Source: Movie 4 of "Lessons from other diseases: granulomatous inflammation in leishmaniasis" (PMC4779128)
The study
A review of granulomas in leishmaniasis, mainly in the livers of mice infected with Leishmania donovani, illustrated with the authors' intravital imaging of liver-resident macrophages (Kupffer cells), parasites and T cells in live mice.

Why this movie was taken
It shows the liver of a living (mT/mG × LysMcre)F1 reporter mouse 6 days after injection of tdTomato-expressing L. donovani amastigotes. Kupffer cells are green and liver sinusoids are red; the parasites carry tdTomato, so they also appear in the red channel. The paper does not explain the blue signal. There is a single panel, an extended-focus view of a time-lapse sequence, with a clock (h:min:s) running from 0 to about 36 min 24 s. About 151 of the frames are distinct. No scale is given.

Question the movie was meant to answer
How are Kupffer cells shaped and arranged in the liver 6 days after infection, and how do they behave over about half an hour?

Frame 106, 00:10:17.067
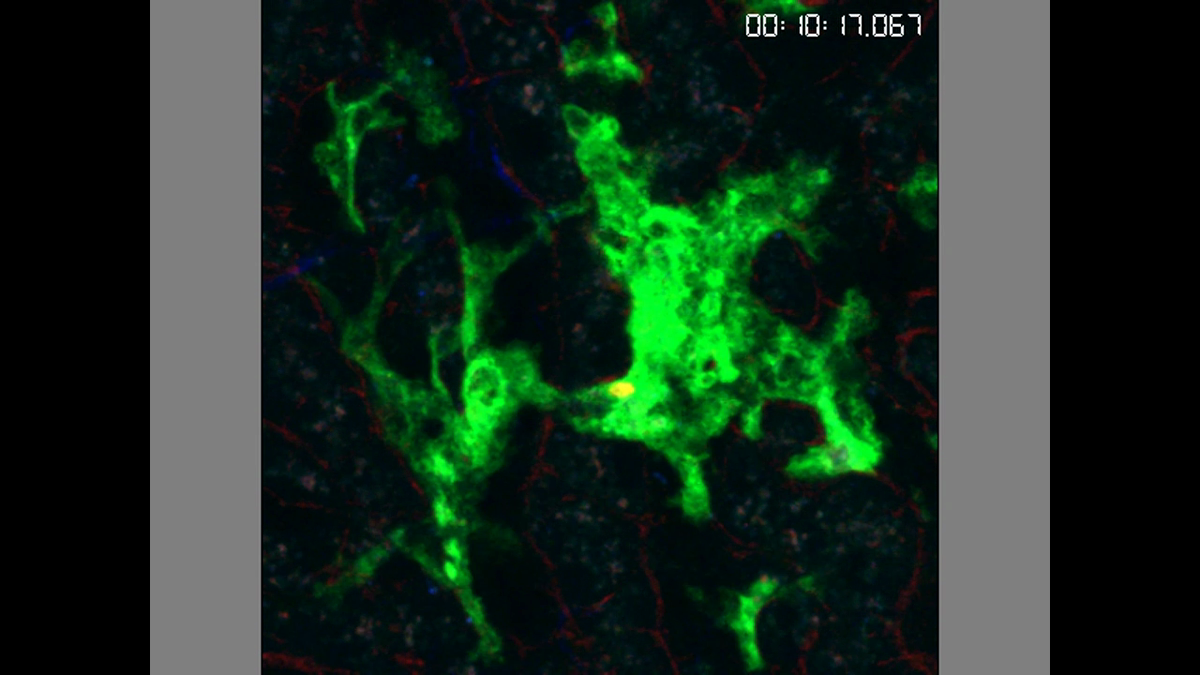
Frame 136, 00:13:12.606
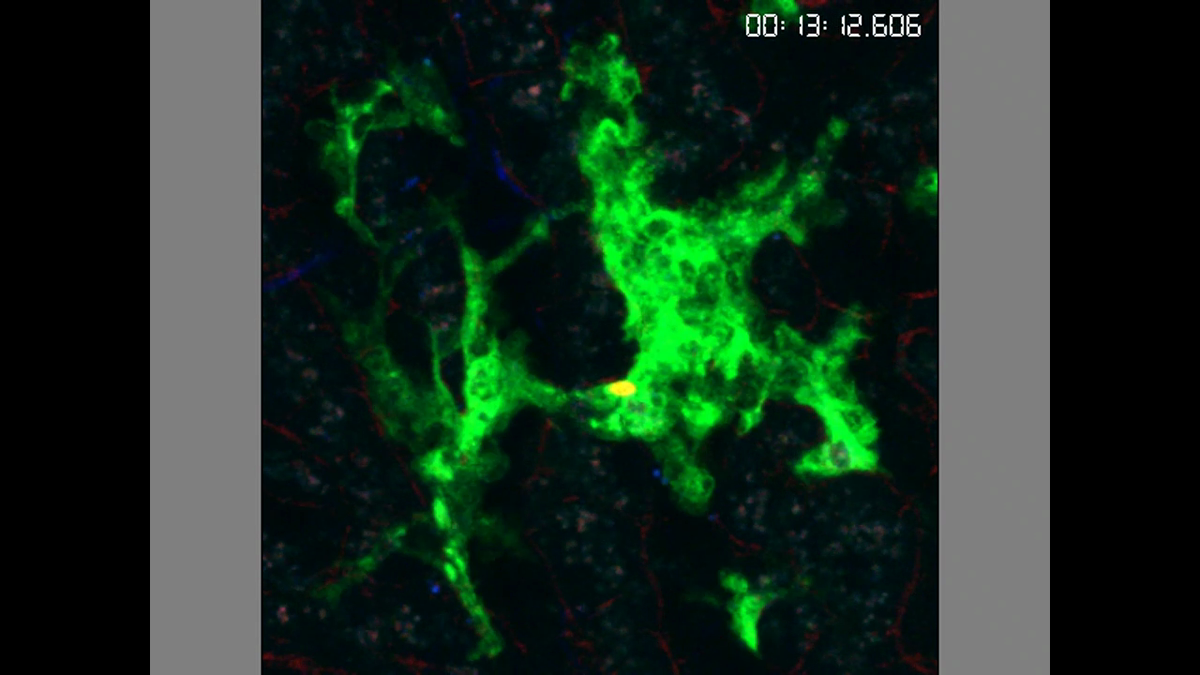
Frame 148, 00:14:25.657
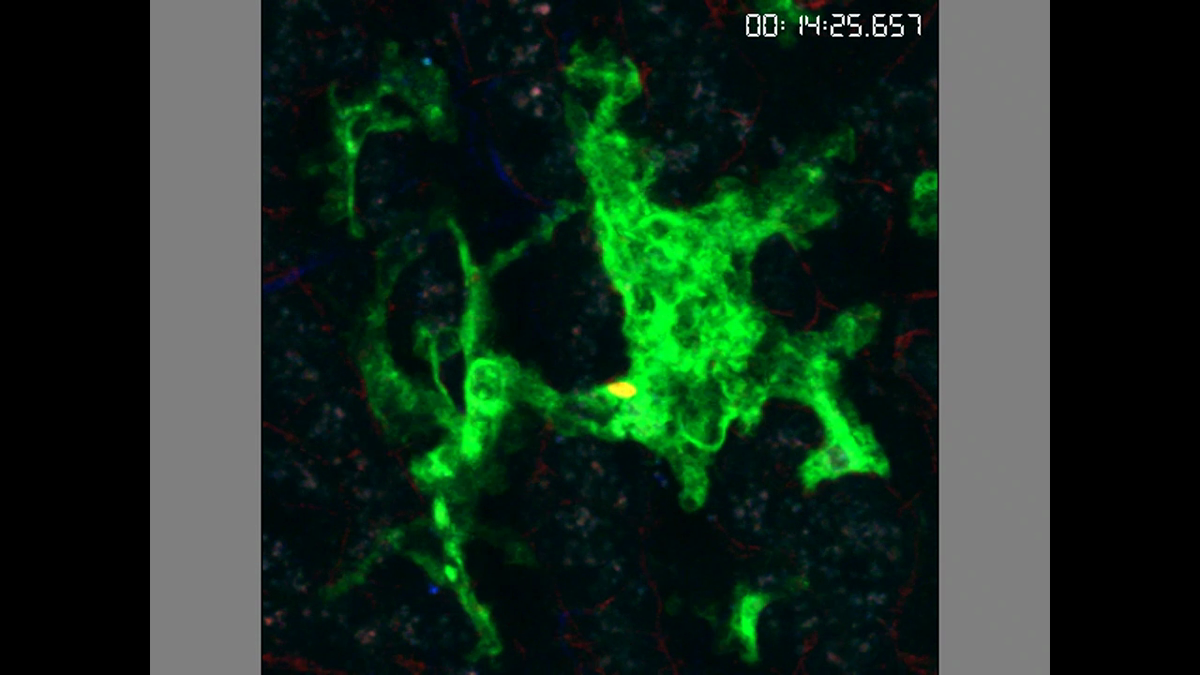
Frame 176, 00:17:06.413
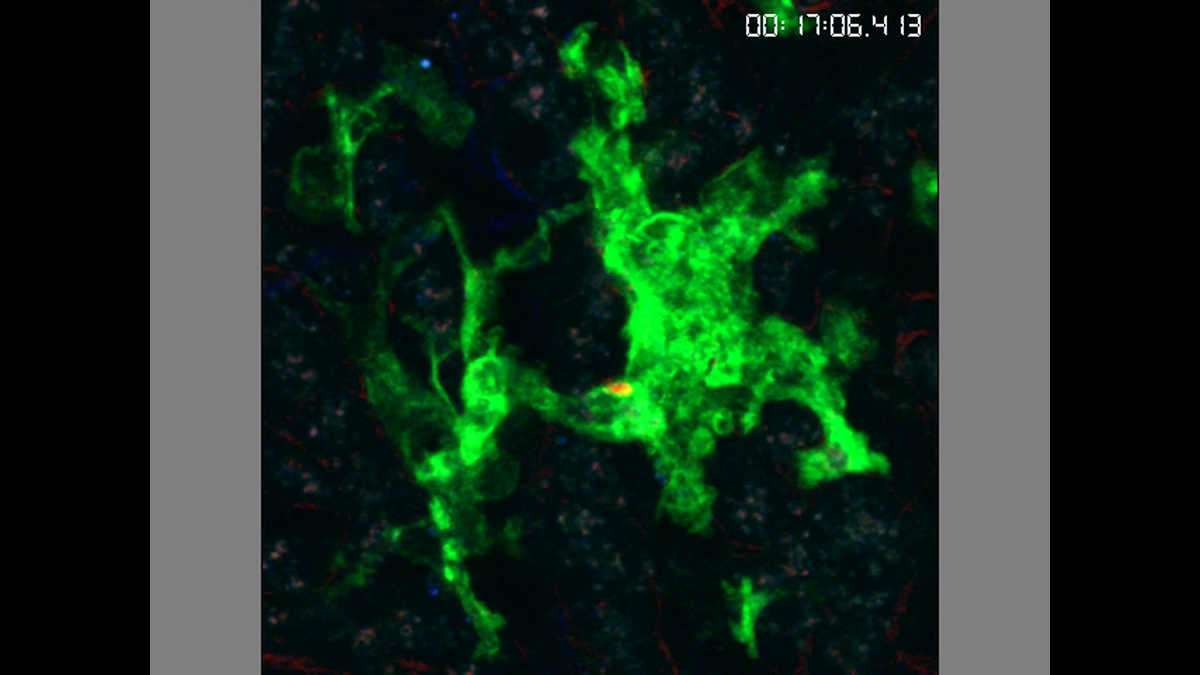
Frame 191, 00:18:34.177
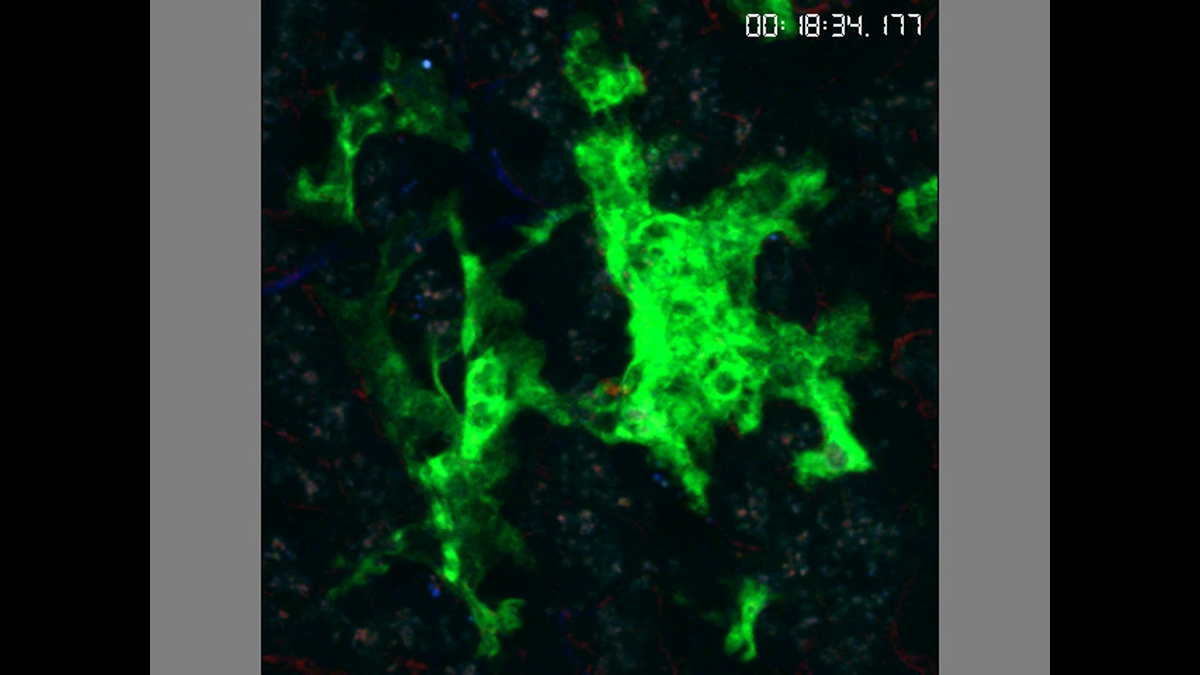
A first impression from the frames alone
The putative parasite elongates and gains GFP-channel signal for minutes before both signals collapse. In the frames the body is round and tdTomato-dominant early. From about 9-10 min it becomes a flattened oval with much stronger GFP-channel overlap. It holds this state until about 16:37, then turns mottled and dim in both channels within about 75 s without moving sideways. The earlier notes record the collapse but not this lead-up. Inference: host membrane may have tightened around an amastigote-containing vacuole before it was damaged, dispersed or moved in depth. Alternatively, the body itself may emit in both channels (autofluorescence, or a photoproduct of tdTomato), which would explain why both fall together.

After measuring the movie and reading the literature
Parasite-like body dims but does not vanish
One bright red body, probably a parasite, at the edge of a macrophage cluster flattens, turns yellow and dims within about a minute and a half, but a weaker flickering red spot stays in place for 18 more minutes, so complete loss is ruled out, while movement in depth, partial damage and hidden bleaching cannot be told apart for certain.

Six days after infection, one bright orange body, probably one or a few tdTomato amastigotes, sits at the edge of a large Kupffer cell assembly. The first reader said it flattens, turns yellow and then loses both colours. The pixels confirm this for one body: the aspect ratio rises from 1.3 to 2.1 between about 7 and 16 min at every threshold, green rises to near saturation, and between 16.7 and 18.5 min red falls from 204 to 21 and green from 239 to 56.

The cause is untested. The decisive evidence, raw z-slices, is not published, and there is no viability or vacuole marker. What can be excluded is complete disappearance. After 18.7 min the site was redder than 95% of 236 control sites in 69 of 74 images. Before the collapse, 4 of 4 single-image red dips recovered at once, and so did one at 17.0 min. In two other day-6 movies, 6 of 28 tracked bodies dimmed strongly and 6 of 6 came back. A small body sampled in 2 um steps, the group's published protocol, could flicker like this.

The green is best read as host membrane. A bright wedge covers the body, runs on into a tapering process, then withdraws, and such large green falls are common across the assembly. I therefore favour membrane movement plus local depth movement, at about 50%.

Several measurements go against this reading. There was no field shift or focus jump, and the dips did not follow whole-field texture change, so the movement must be local. The spot recovered only in isolated images, up to 216; a steady rise was not significant (p = 0.16), and the late brightness (p = 0.03) was a split chosen after the fact. The comparison bodies lost little green, 0.71-0.99 of normal, unlike this one. Red and green dips were correlated from 9 to 16.9 min (r = 0.69), although green barely varied; against a single emitter stands one image pair in which red rose while green fell. Bleaching may have used up headroom hidden by clipping, but it is about nine times too slow alone.

The source passages do not report this, and Fig. 1d, the only panel of this field, shows just the early orange body. The nearest paper opened measures host fluorescence around L. major during cell-to-cell transfer in skin, with a labelled recipient missing here. What is left is a description of one event, most likely shaped by projection, sampling and clipping. Partial parasite damage is not excluded.

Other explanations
(a) Parasite or vacuole damaged or partly dispersed, about 20%. For: mottled look, about 90% red loss in under 2 min, incomplete recovery. Against: earlier dips were reversible and complete loss is excluded (69 of 74 images above controls). No viability marker.

(b) Bleaching hidden by display clipping as main cause, about 15%; likely a contributor. For: background red fades with a time constant of 5.3 min, and body red is clipped. Against: the collapse is about nine times faster, green falls too, and later isolated peaks reach 216.

(c) One emitter in both channels, under 5%. Against: from 17.0 to 17.2 min red rose 104 to 163 while green, not clipped on average, fell 215 to 201. This is one image pair. Against my rejection: from 9 to 16.9 min red and green dips were correlated (r = 0.69), though green varied by only 0.8%, and both fell together in the collapse.

(d) Host membrane truly tightening around a vacuole, about 10%. No vacuole marker and no slices, so it cannot be separated from a process lying above or below.

(e) Loss of the GFP host or transfer to an unlabelled cell, about 5%. For: red persists in a green-poor spot. Against: red fell sharply too, and no recipient or host death is visible.

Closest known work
Nearest, PMC10443809 (opened, passages): L. major in mouse skin; measures host fluorescence around single parasites over time and shows it dropping as parasites pass to new cells. Same kind of measurement; differs in species, organ and a labelled recipient, and here red falls too.
PMC4180915 (opened, passages): same reporter mice, tdTomato L. donovani and z-stack protocol, uptake in about 20 s; loss of parasite signal not in the passages read.
PMC2837408 (opened, passages): origin of the tdTomato L. donovani and liver two-photon method; question is antigen presentation.
PMC3279510 (opened, passages): L. major amastigotes in tight vacuoles that reshape and divide in culture; much slower.
PMC8775990 (opened, passages): multiphoton bleaching of tdTomato.
PMC8172142: search result only.
Left as new: only the description of this one body's flattening, yellowing and partial dimming; no new mechanism is established.

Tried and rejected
First crop was misplaced because the contact sheets were cropped; corrected in a check. Field drift or focus jump at 17 min: not found. Red dips tied to whole-field texture change: none before the collapse, weak afterwards (rho 0.32). Residual red spot as mere background: rejected against 236 control sites. Steady late rebrightening: not supported (rho 0.16, p = 0.16), so my earlier wording is narrowed. New red object after the collapse: only weak, mostly peripheral spots. Threshold dependence of elongation: rejected. Partly failed scripts in checks were rerun as checks.

